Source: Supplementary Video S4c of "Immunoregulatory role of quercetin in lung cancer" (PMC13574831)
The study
The authors test what quercetin, a plant flavonoid, does to lung cancer, using human lung tumour cell lines, mice injected with tumour cells, and cultured mouse lung slices. One part examines cell migration.

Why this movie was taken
It is one of three replicate videos (a, b, c) of a wound healing (scratch) assay on H520 cells, a human lung squamous cell carcinoma line, treated with 50 µM quercetin; matching control H520 cells are in Video S3. Cells were plated in a 24-well plate for 24 h, treated with mitomycin C (which blocks cell division) for 1 h, scratched with a 100 µl pipette tip, washed, given medium with quercetin and filmed at once. Single panel, phase contrast, no fluorescent markers: the smooth grey diagonal band is the cell-free scratch, with the cell layer on both sides. One image every 20 min for 20 h (61 frames). No clock, scale bar or label in the frames; the treatment is known only from the caption.

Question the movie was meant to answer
How do the cells at the scratch edges behave in the presence of quercetin, and does the gap area change over 20 h?

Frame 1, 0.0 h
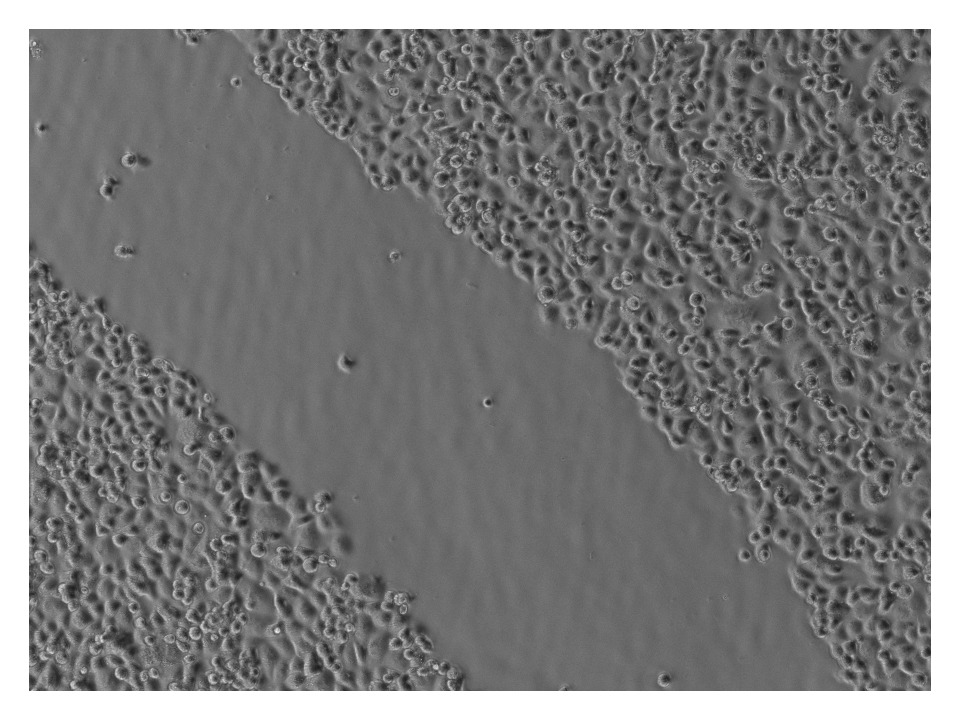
These H520 cells are squamous carcinoma cells from human lung, epithelial in origin, growing as a crowded sheet that the scratch has split into two facing fronts. In other epithelial sheets, losing neighbours on one side frees edge cells to polarise: Rac-driven actin polymerisation pushes out lamellipodia, new integrin adhesions grip the substrate, myosin pulls the cell body forward, and cell-cell junctions pass that pull to the rows behind. Because mitomycin C has blocked division, any closure here should come mainly from migration and spreading rather than new cells. The test is whether that response survives 50 µM quercetin, which in other work inhibits several kinases, including PI3K, that support protrusion and survival.

At this first time point the fronts have not visibly responded. Edge cells are compact and rounded, with bright phase halos and no broad, flat lamellipodia, probably because the tip has just torn away their neighbours and they have had no time to respread. Both margins are fairly straight and the gap is bare apart from a few round, isolated cells or remnants, probably dislodged by the scratch. Behind the edges, cells are tightly packed, many polygonal or elongated, with scattered rounded cells and granular clumps that may be loosely attached or dying; a drug effect cannot be read this early.

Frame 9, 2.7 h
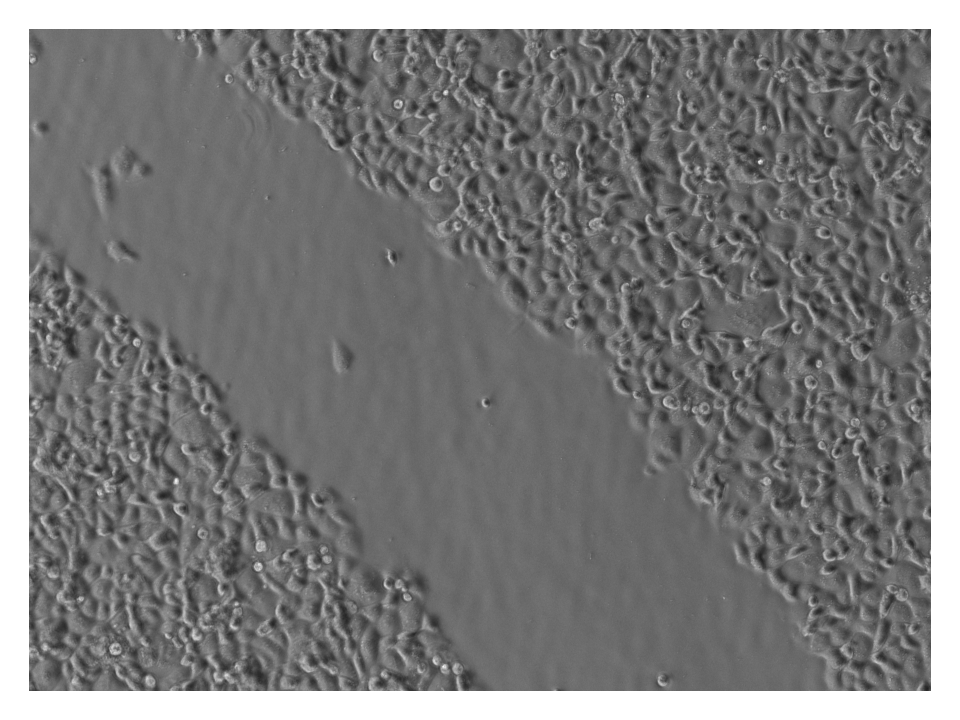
The cells have re-gripped the substrate and both fronts have begun a slow advance, so 50 µM quercetin has not blocked spreading or early migration. The clearest evidence is in the gap: several isolated cells that were round at the start had begun to flatten by about 1 h and are now spread and angular or elongated. My earlier note allowed that these might be remnants; most are living, adherent cells, though a couple stay round. Because they have no neighbours, their spreading needs no push from the sheet, and probably reflects new integrin adhesions and actin-driven protrusion.

Edge cells have likewise lost much of their rounded outline, and the gap has narrowed modestly and unevenly, with small bulges forming along the upper front. Part of this gain is probably flattening rather than true translocation. Behind the edges, cells also flatten and elongate, while a thin or bare patch in the upper sheet persists. Scattered bright, round cells may be detaching or dying, but without the control this cannot be attributed to quercetin.

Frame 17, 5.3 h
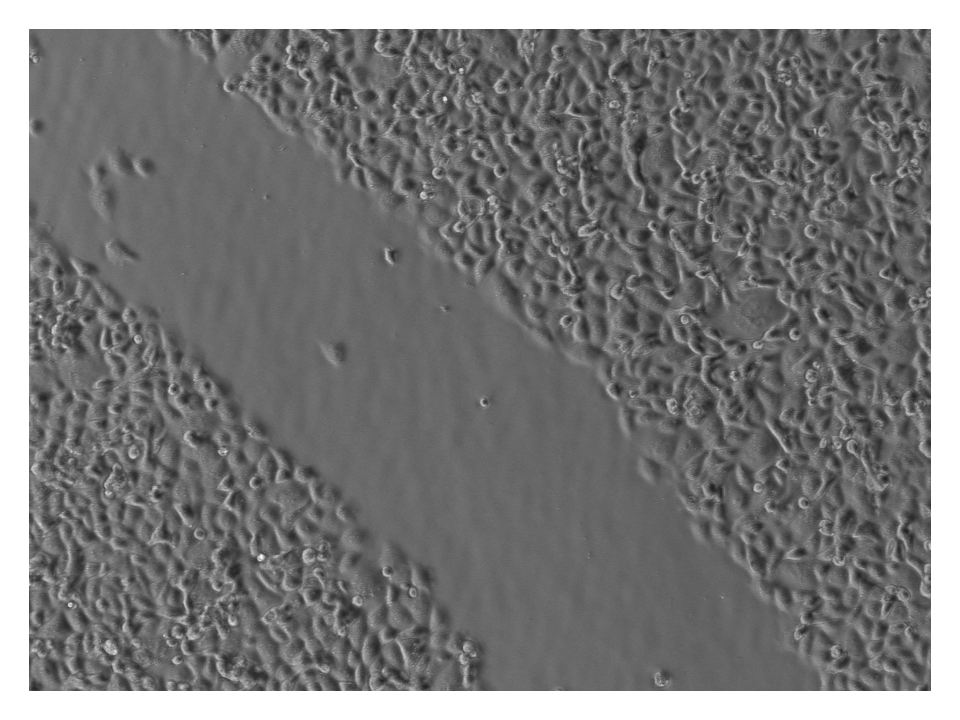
Both fronts keep advancing, but slowly and as cohesive sheets. The gap is only slightly narrower than at 2.7 h, and no edge cell has broken away or become a clear leader. The upper front has become smoother, with the notches between its earlier bulges partly filled and flatter cells along the rim. Edge cells probably spread into these recesses while junctions and actomyosin tension keep neighbours aligned, as in other epithelial fronts.

The isolated cells in the gap change shape but barely travel: one elongated cell shortens and broadens, and the small group separates into more compact cells. They can remodel their actin and adhesions, yet persistent movement is weak, whether from quercetin or H520's own low motility.

The "thin or bare" patch in the upper sheet now has a rounder outline and a granular centre, so it may be one very flat, enlarged cell rather than a hole. Bright, round cells have not visibly accumulated, which argues against widespread early death.

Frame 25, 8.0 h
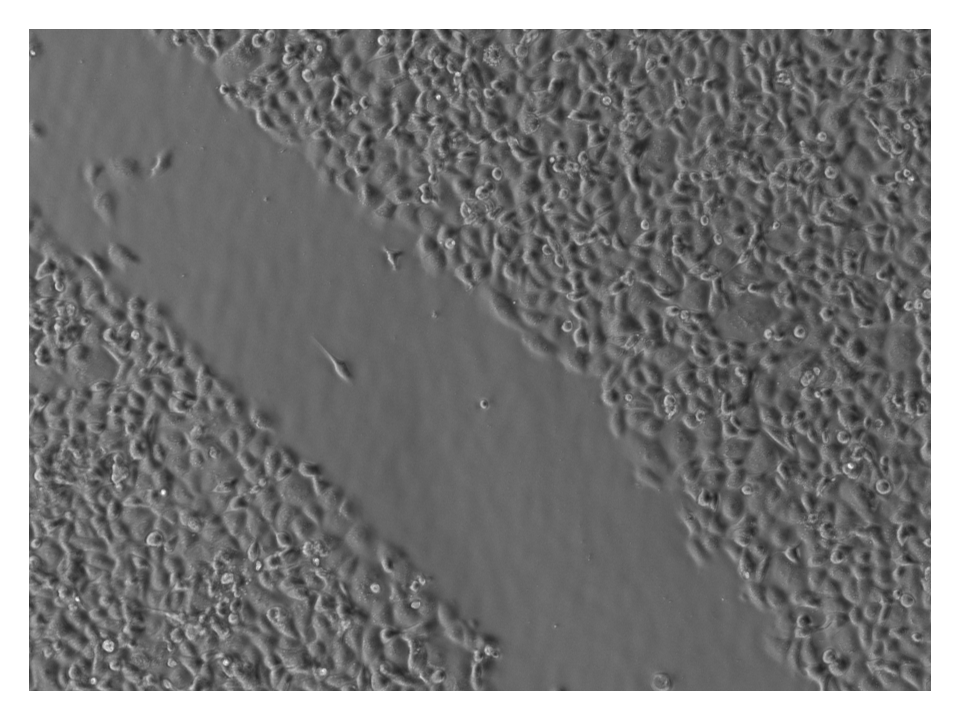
The isolated cells now show the most change, switching from compact to polarised shapes, while the sheets still advance only slowly. The cell in mid-gap lengthens from about 6.7 h and by 8.0 h has a compact body and a long, thin tail pointing toward the small group of isolated cells, its body having shifted slightly along the gap in the opposite direction. Another near the upper front puts out several thin arms, and one member of the small group becomes a spindle. So these cells can still build processes and break symmetry. Because the body moves away from the tail, the tail is more likely a rear whose old adhesions release slowly than a leading protrusion, though a probing process is not excluded.

Both fronts gain a little ground, unevenly, and a few cells jut from the lower stretch of the upper front without leaving it, so junctions probably still hold them.

The flat patch keeps its outline, so its neighbours have not visibly crept over it. Bright, round cells look somewhat crisper, but a focus shift could explain that, so I would not infer rising death from them. One round cell in the lower sheet does become lobed by 8.0 h, which could be early blebbing.

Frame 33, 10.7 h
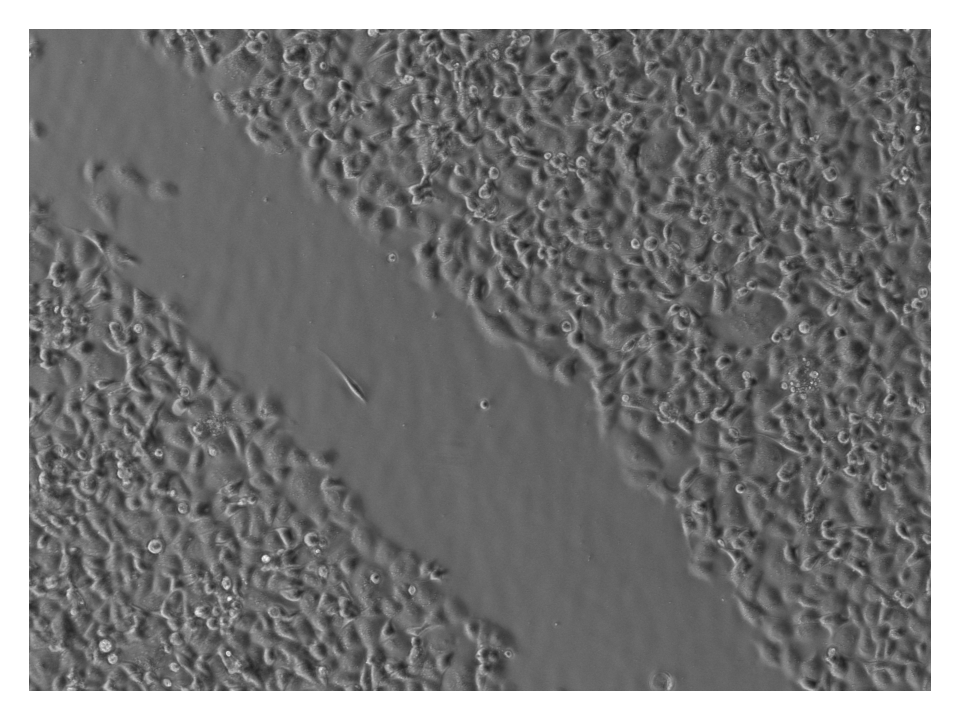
Individual cells now take opposite paths while both sheets keep closing slowly, leaving about two thirds of the starting gap width. Near the small isolated group, spindle-shaped cells of the lower front reach the nearest isolated cell at about 9.3–10 h and overlap it, so part of the closure comes from the sheet meeting a stray cell.

In the upper sheet, a bright, rounded cell breaks up from about 9 h into a cluster of small, refractile beads that persists, and between 9.3 and 9.7 h a cell just behind the lower front abruptly becomes a cluster of fine granules. These look like apoptosis, in which caspase-driven actomyosin contraction splits a cell into membrane-bound bodies, though no death marker confirms it, and a few events do not implicate quercetin.

The many-armed cell near the upper front pulls in its processes and by 10.3 h is a small, round body, so it has probably lost most of its adhesion and may be dying. The mid-gap cell really travels: its body moves away from the small group until about 10 h, by roughly a seventh of the starting gap width, as its old tail shortens. It then stalls and regrows a long, thin process toward the group, which suggests that its polarity is about to turn round.

Broad, flat cells spread from the lower stretch of the upper front, still attached to it.

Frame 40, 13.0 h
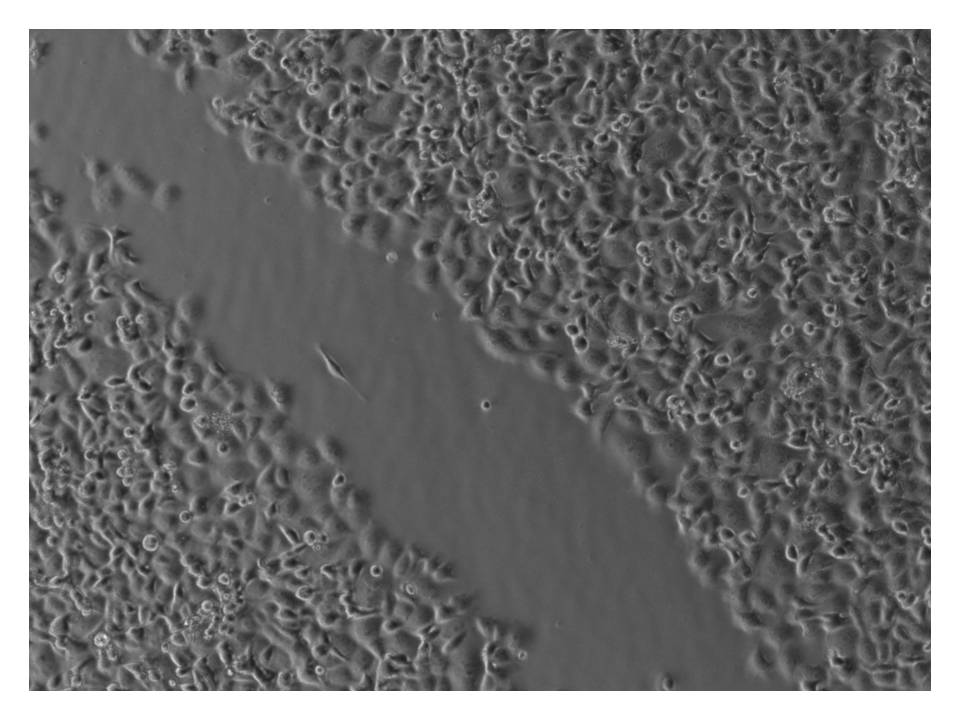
The clearest event is a reversal by the mid-gap cell, whose body slides into the thin process it had extended. At 10.7 h that process led toward the small group of isolated cells; by 13.0 h the body has moved that way by about a tenth of the starting gap width, undoing most of its earlier run, and a fine tail trails behind. The process therefore became the leading protrusion. The cell probably anchored it with new adhesions, then contracted its rear. It still moves along the gap, not across it.

Both fronts advance slightly and stay joined, with rounded edge cells bulging from the lower front and a recess in the upper front filling.

Just behind the upper front a second cell in that sheet turns granular and beaded at about 11 h and stays that way, again resembling apoptosis. Round cells also stand out more sharply from this time, but the focus changed then, so I do not read that as a wave of rounding. One cell near the beaded one does round up fully by about 12.3 h. Meanwhile the flat patch shrinks from rounded to a narrow wedge, mostly by 12 h, because neighbours are moving in or the flat cell is contracting. The beaded cells suggest some ongoing death, not shown to be due to quercetin.

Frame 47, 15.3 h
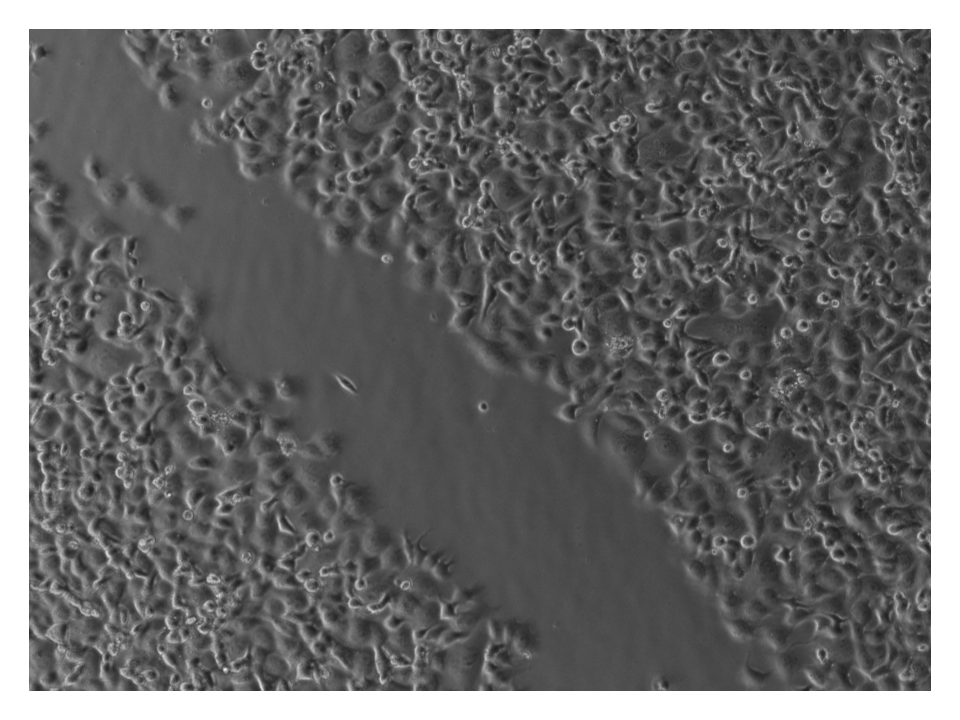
The mid-gap cell reverses again. By 14.0 h its body slides back into the fine tail it had left behind, and by 15.3 h it has shortened into a compact spindle and begun to drift toward the small group once more. The cell probably swaps its leading and trailing ends, as contraction pulls the body toward whichever process holds best, so it makes directed runs of a few hours without keeping one polarity.

The upper front supplies most of the gain now, and the gap, at a little over half its starting width, stays clearly open. Along the lower front, a row of edge cells points narrow tips into the gap, so they are polarised locally but none breaks away. Just behind that front, near the mid-gap cell, one cell turns abruptly into a sharply beaded body between 13.7 and 14.0 h and remains so. This resembles apoptosis, and a change completed within one 20-min interval fits rapid blebbing.

The flat patch stops shrinking, and its pointed end becomes a blunt, smooth tongue pushing slightly toward the gap. This favours a living, spread cell extending a broad protrusion over a passively filling hole. Just behind the upper front, the cell that had rounded up earlier stays spherical and undivided. It may be losing adhesion or held in mitosis, but phase contrast cannot separate these.

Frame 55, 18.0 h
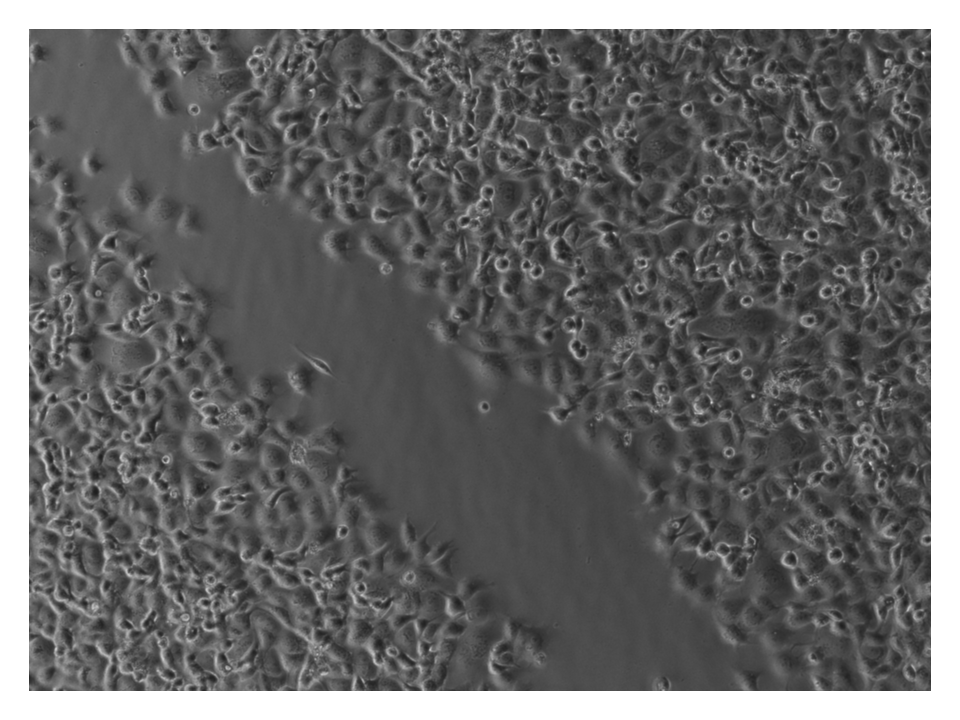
A cell just behind the upper front appears to divide, or try to. Spherical for several hours, it pinches between 16.3 and 16.7 h into two equal round bodies that stay paired to 18.0 h. That looks like cytokinesis after a long mitotic delay, so the mitomycin C block may be incomplete, though symmetric blebbing of a dying cell could look similar. One event adds nothing to closure.

The mid-gap cell starts another cycle of crawling. It regrows a thin process toward the small group of isolated cells, and by 18.0 h its body has moved the same way. It keeps its protrusion and contraction machinery but settles its polarity only briefly. Members of that group creep farther into the gap as separate, compact cells, and the lower front draws up alongside them.

Both fronts gain slightly without closing the gap. Near the mid-gap cell, a rounded edge cell projects farther from the lower front, linked to it by a thin, clear sheet. Behind this stretch many cells look broader and flatter, so spreading probably adds to the advance.

The beaded body behind the lower front persists with neighbours closely ringed around it; no extrusion is visible. Deep in the upper sheet, a clump that was already granular resolves by about 16 h into several bodies nearly as large as whole rounded cells, so this is probably a clump of cells rather than one cell in fragments.

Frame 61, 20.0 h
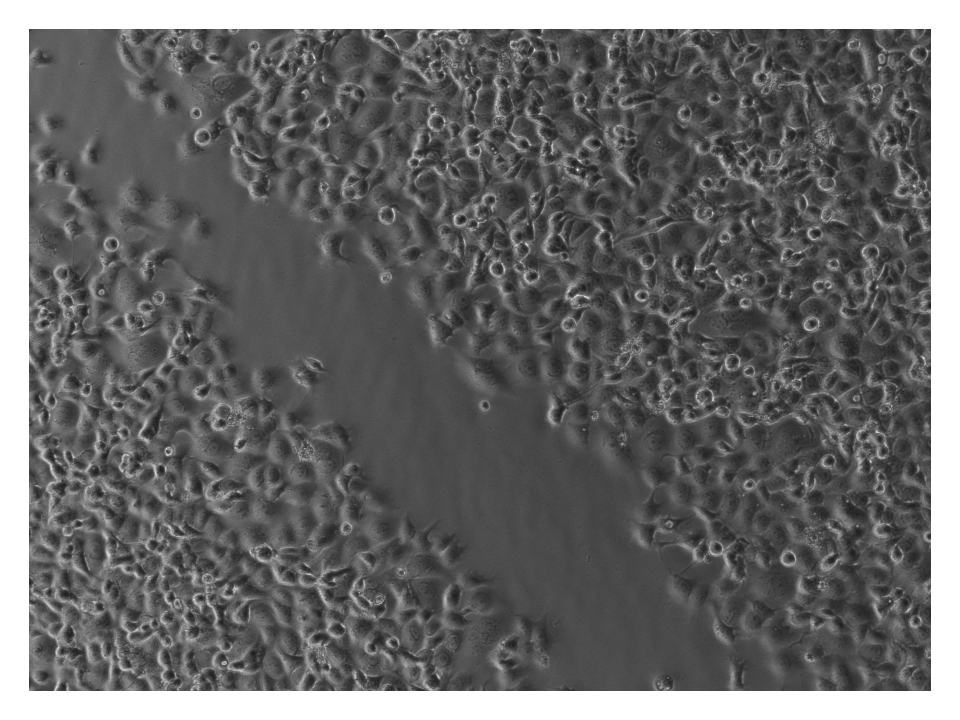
The mid-gap cell stalls beside the edge cell that had projected toward it. It stops travelling along the gap from about 18.3 h, shortens after about 19 h, and at 20.0 h lies against that cell as a short spindle, still distinct and still trailing a fine tail. Contact probably suppressed its protrusion or let the cells adhere, though no junction can be seen here.

Farther along the upper front, edge cells advance unevenly, and clear, arc-edged pockets open between and behind them from about 18.7 h. Concave margins like these suggest cells stretched between a few adhesions under actomyosin tension.

Several cells round up, one near the small isolated group by 18.7 h and another near the upper front by about 19.3 h. They could be losing adhesion, entering mitosis or dying. The two bodies formed by the earlier cleavage draw together into one irregular body by 18.7 h, as in failed cytokinesis or death. The beaded body behind the lower front stays in place, so it has not been visibly extruded.

After 20 h under quercetin, the cells still migrate, and the gap has lost a little over half its width but is open. In two focused control movies, H520 gaps shrink to roughly a tenth to a seventh of their starting area or less, so quercetin probably slows closure rather than stopping it.

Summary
H520 cells are epithelial tumour cells that answer a scratch by spreading, protruding and crawling into free space. In other epithelia, actin pushes the edge out, integrins grip, myosin pulls the body forward and junctions link the rows. With mitomycin C limiting division, closure here should come mainly from movement and flattening.

Edge cells began compact and rounded (0 h), then respread and started advancing by 2.7 h. Both sheets then moved in steadily but unevenly, staying largely cohesive, with no clear leader cell breaking away. Cells behind the fronts became broader and flatter (10.7–20 h), so spreading probably supplied part of the advance.

Isolated cells remodelled more dramatically. The mid-gap cell crawled back and forth along the gap, turning round at about 10, 13 and 14.5 h, and stalled against a lower-front cell from about 18.3 h. A few cells broke into apoptosis-like beads (about 9, 9.7, 11 and 14 h). One rounded cell pinched in two at 16.7 h, as if dividing despite mitomycin C, but the halves drew together again. By 20 h the fronts still faced each other across open substrate.

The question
Yes, the gap shrinks under 50 µM quercetin, without closing. Its mean width falls by about 19% at 5.3 h, a third at 10.7 h, 45% at 15.3 h and 56% at 20 h, with no arrest. Both fronts contribute similarly. Edge cells spread, flatten and advance together; some form narrow tips (15.3 h), and a few project ahead by 20 h.

The movie answers this descriptive question clearly, best in the 0, 5.3, 10.7, 15.3 and 20 h frames. Measured the same way, the other treated replicates (S4a, b) keep about two thirds of their gap area at 20 h and this one about 42%, whereas controls S3b and S3c keep about 14% and 10% or less. S3a is too poorly focused to measure at the end. Quercetin therefore probably slows closure, and this is the fastest-closing treated replicate; cell density and focus differ between movies, so the size of the effect is uncertain.

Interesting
1. The mid-gap cell runs for a few hours at a time along the gap, reverses repeatedly, then stalls on meeting the front (6.7–20 h). It may make protrusions but fail to hold polarity. The reversals are clear, but this is one cell and a quercetin link is a guess. Test: track many sparse cells with and without drug, imaging a Rac or PI3K activity reporter.

2. Cells near the fronts become broad and flat, especially from 15.3 h. Cells near the fronts of control S3b do the same, so this need not be a quercetin effect; spreading into freed space or mitomycin-induced enlargement could explain it. Test: segment membrane-labelled cells, measure area and volume, and compare each drug alone; stain for senescence markers.

3. Clusters of refractile beads appear within the sheets and persist, rather than clearing quickly. They may be apoptotic cells that neighbours fail to extrude or engulf. Apoptosis is likely but unconfirmed, failed clearance is speculative, and clumps of round, refractile bodies are also common in control S3b. Test: caspase-3/7 and annexin V reporters with labelled neighbours, against control and mitomycin alone.

